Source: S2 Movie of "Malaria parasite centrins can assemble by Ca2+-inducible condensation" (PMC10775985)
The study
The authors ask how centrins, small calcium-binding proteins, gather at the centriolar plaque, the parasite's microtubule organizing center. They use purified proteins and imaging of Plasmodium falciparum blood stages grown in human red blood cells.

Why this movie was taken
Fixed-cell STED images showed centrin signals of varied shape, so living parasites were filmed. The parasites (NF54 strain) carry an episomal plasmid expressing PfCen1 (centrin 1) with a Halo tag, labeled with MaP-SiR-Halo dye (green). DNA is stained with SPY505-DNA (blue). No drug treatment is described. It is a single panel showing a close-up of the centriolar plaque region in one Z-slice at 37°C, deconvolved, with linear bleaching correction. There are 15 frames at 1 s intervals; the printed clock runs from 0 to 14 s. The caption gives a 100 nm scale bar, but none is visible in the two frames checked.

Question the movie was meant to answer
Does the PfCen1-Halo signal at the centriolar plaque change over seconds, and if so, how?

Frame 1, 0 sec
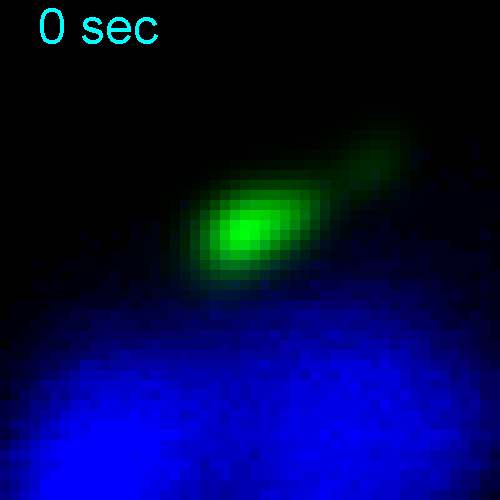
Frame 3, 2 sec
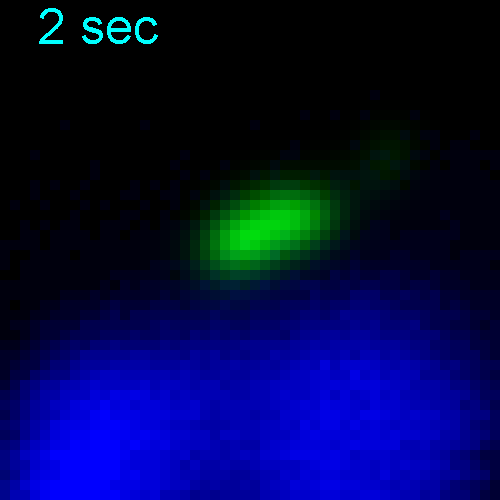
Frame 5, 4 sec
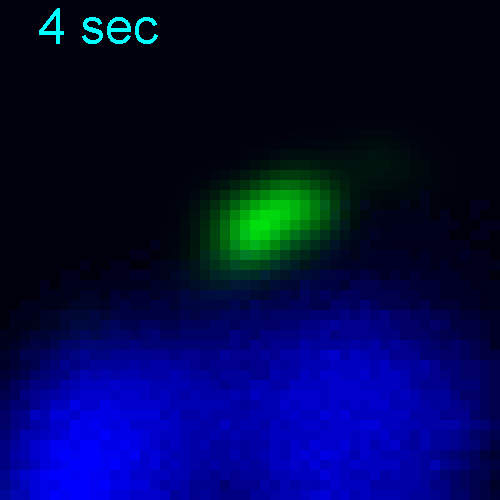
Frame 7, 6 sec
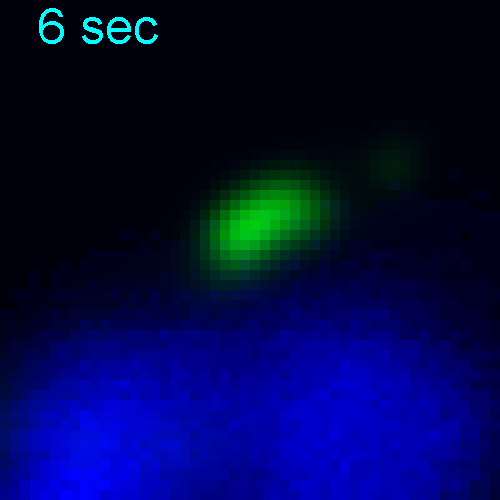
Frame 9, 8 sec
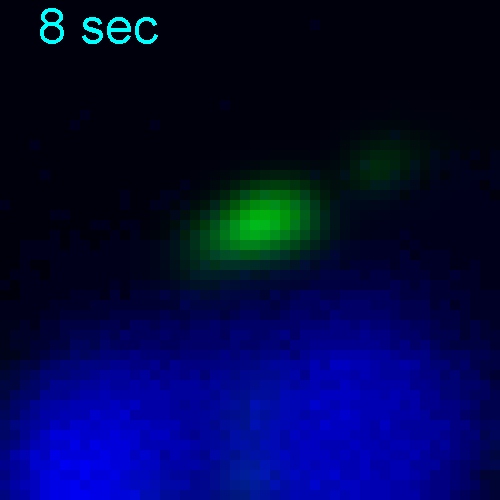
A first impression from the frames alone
The outer-plaque PfCen1 assembly changes shape every second while staying anchored. Seen: the main body repeatedly switches between a compact oval (1, 9, 13 s) and elongated, tapered or shouldered forms (2, 8, 12, 14 s), staying in place beside the nucleus without net growth or lasting splitting. Aspect ratio runs from about 1.35 to nearly 2. Established: synthesis and degradation are too slow for this, and centrins can self-associate through calcium-binding EF-hands. Inference: the outer centriolar plaque may be a soft, condensate-like assembly held at the envelope rather than a stiff scaffold. Tilt in a single slice is the main alternative.

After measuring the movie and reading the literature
Malaria centrin spot changes apparent outline each second
In one of two filmed parasites, the spot of centrin beside the nucleus looks longer or shorter from one second to the next without moving away, which the authors already plotted, and a single thin-slice movie cannot tell soft deformation from tilting plus imaging noise.

What cannot be tested comes first. This is one focus in one optical slice, without 3D data, a fixed-cell control or raw photon counts. The cause of the shape change is therefore untested, and nothing here reaches beyond that focus.

Centrin 1 gathers on the outer side of the malaria parasite's centriolar plaque. The first reader saw the spot change shape each second while staying in place, and suggested a soft, condensate-like assembly. The observation holds. The main body's aspect ratio swings between 1.31 and 2.06 over 15 frames, compact at 1, 9 and 13 s and longest at 2, 12 and 14 s; 8 s is average. Its centre moves by less than half a native pixel (SD). Length varies by 11%, width by 4%. The only other comparable focus, in S1, stays between 1.03 and 1.20, so this is one of two foci.

Three causes were compared. A drop stretching at constant volume should narrow as it lengthens: the model slope is -0.34, against zero for tilt. The movie gives -0.03, interval -0.21 to 0.12. That speaks against simple in-plane stretching, although width is close to the smallest spot seen and narrowing could be hidden. Against tilt, brightness falls with length less steeply (-0.45) than tilt predicts (-1.01), nearer to stretching (-0.72). Noise on a motionless rod can give the length scatter, but it matches length and width scatter together in only 1-8% of simulated runs at 200-400 photons, and 1% or less above that. I had first judged noise sufficient; the joint test weakens that. Some movement or deformation beyond noise is thus likely, though this rests on an assumed microscope model. Shapes carry no positive memory between frames, so real motion would be faster than the sampling.

The source paper already has it. Fig 1E uses this movie, names it 'stretching-shape' and plots dimensions and aspect ratio at all 15 times. The text calls it stretching and retracting along an axis, reminiscent of condensates. Replying to an unconvinced reviewer, the authors said the movies are no direct evidence, yet argue against a solid aggregate and mention duplication. S10 Fig holds static sizes only. No tilt or noise control was found.

One side note: the published ratio reaches about 3.1. A low outline that takes in the flickering satellite fits that trace better (r = 0.80 against 0.44), but it was the best of eight thresholds, so only a hint.

Verdict: a real apparent shape change, already published, with the liquid reading undecided.

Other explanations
1. Real soft deformation (about 30%). FOR: log-length variance is 5.7 times that of S1; the length-brightness slope lies nearer to stretching than to tilt; purified PfCen1 fuses and wets and hexanediol dissolves foci in parasites (source and reviewer replies). AGAINST: no narrowing with lengthening, no memory between frames. Width is near the S1 spot size, so narrowing may be hidden by resolution. Total intensity cannot test conserved mass (bleach correction, clipping).
2. Noise alone on a motionless body (about 10%). FOR: simulated rods at 200-400 photons reach the observed length scatter. AGAINST: length and width scatter together are matched in only 1-8% of simulated 15-frame runs at 200-400 photons, 1% or less at 800-1600, and 2% or less for two fixed lobes. My first simulation had suggested noise was sufficient by itself; the fuller test weakens that. It still depends on an unknown photon count and deconvolution, and the simulated rods are slightly shorter than the real body (L 6.4-6.7 v 6.96).
3. Two sub-bodies, for example a duplicating plaque, as sole cause (about 5%). FOR: two lobes at 14 s; two-spot fits; the authors suggest duplication. AGAINST: fitted separation varies 4.2-6.7 px, so fixed lobes with changing brightness are not enough; a second focus appears on average about 65 min after the first (PMC8473725).
4. Stage drift: excluded as main cause; DNA shift is slow, detrended SD 0.12 px.
5. Satellite merging: excluded for the main-body fit (r with AR 0.05), perhaps present in the published plot.
6. Clipping: frames 1-2 only.

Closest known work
Nearest: PMC10775985 (source, opened): same movie, same observation, measured, same condensate-like reading. Nothing is left as new in the observation or idea; what I add is only the width-length and noise test.
PMC10180636 (opened in passages): PfSlp, an Sfi1-like centrin partner with a probably elongated shape; fixed STED of centrin, no second-scale shape dynamics in the passages read.
PMC8473725 (opened in passages): live PfCentrin1-GFP and fixed STED; second centrin focus about 65 min after the first; no 1-s shape dynamics in the passages read.
PMC8349556 (abstract only): pericentrin condensates at human centrosomes; same concept, different protein.
PMC6361220 (abstract only): PbCEN-4 at the plaque; no shape dynamics in the abstract.

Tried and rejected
- Total intensity as conserved-mass test: rejected, bleach correction and clipping remove its meaning.
- S1 as simple noise floor: weakened, simulated rods scatter more than round spots at equal photon number.
- Noise alone as sufficient: my first simulation suggested it; testing length and width scatter jointly in 15-frame runs makes it uncommon, at most 8%.
- Two fixed lobes plus noise: joint match 2% or less.
- Length-brightness relation as evidence for tilt: rejected, noise and stretching give it too.
- Satellite exchange with the body: r = -0.08.
- Stage drift: too small and slow.
- First noise script failed on a software error, rewritten.

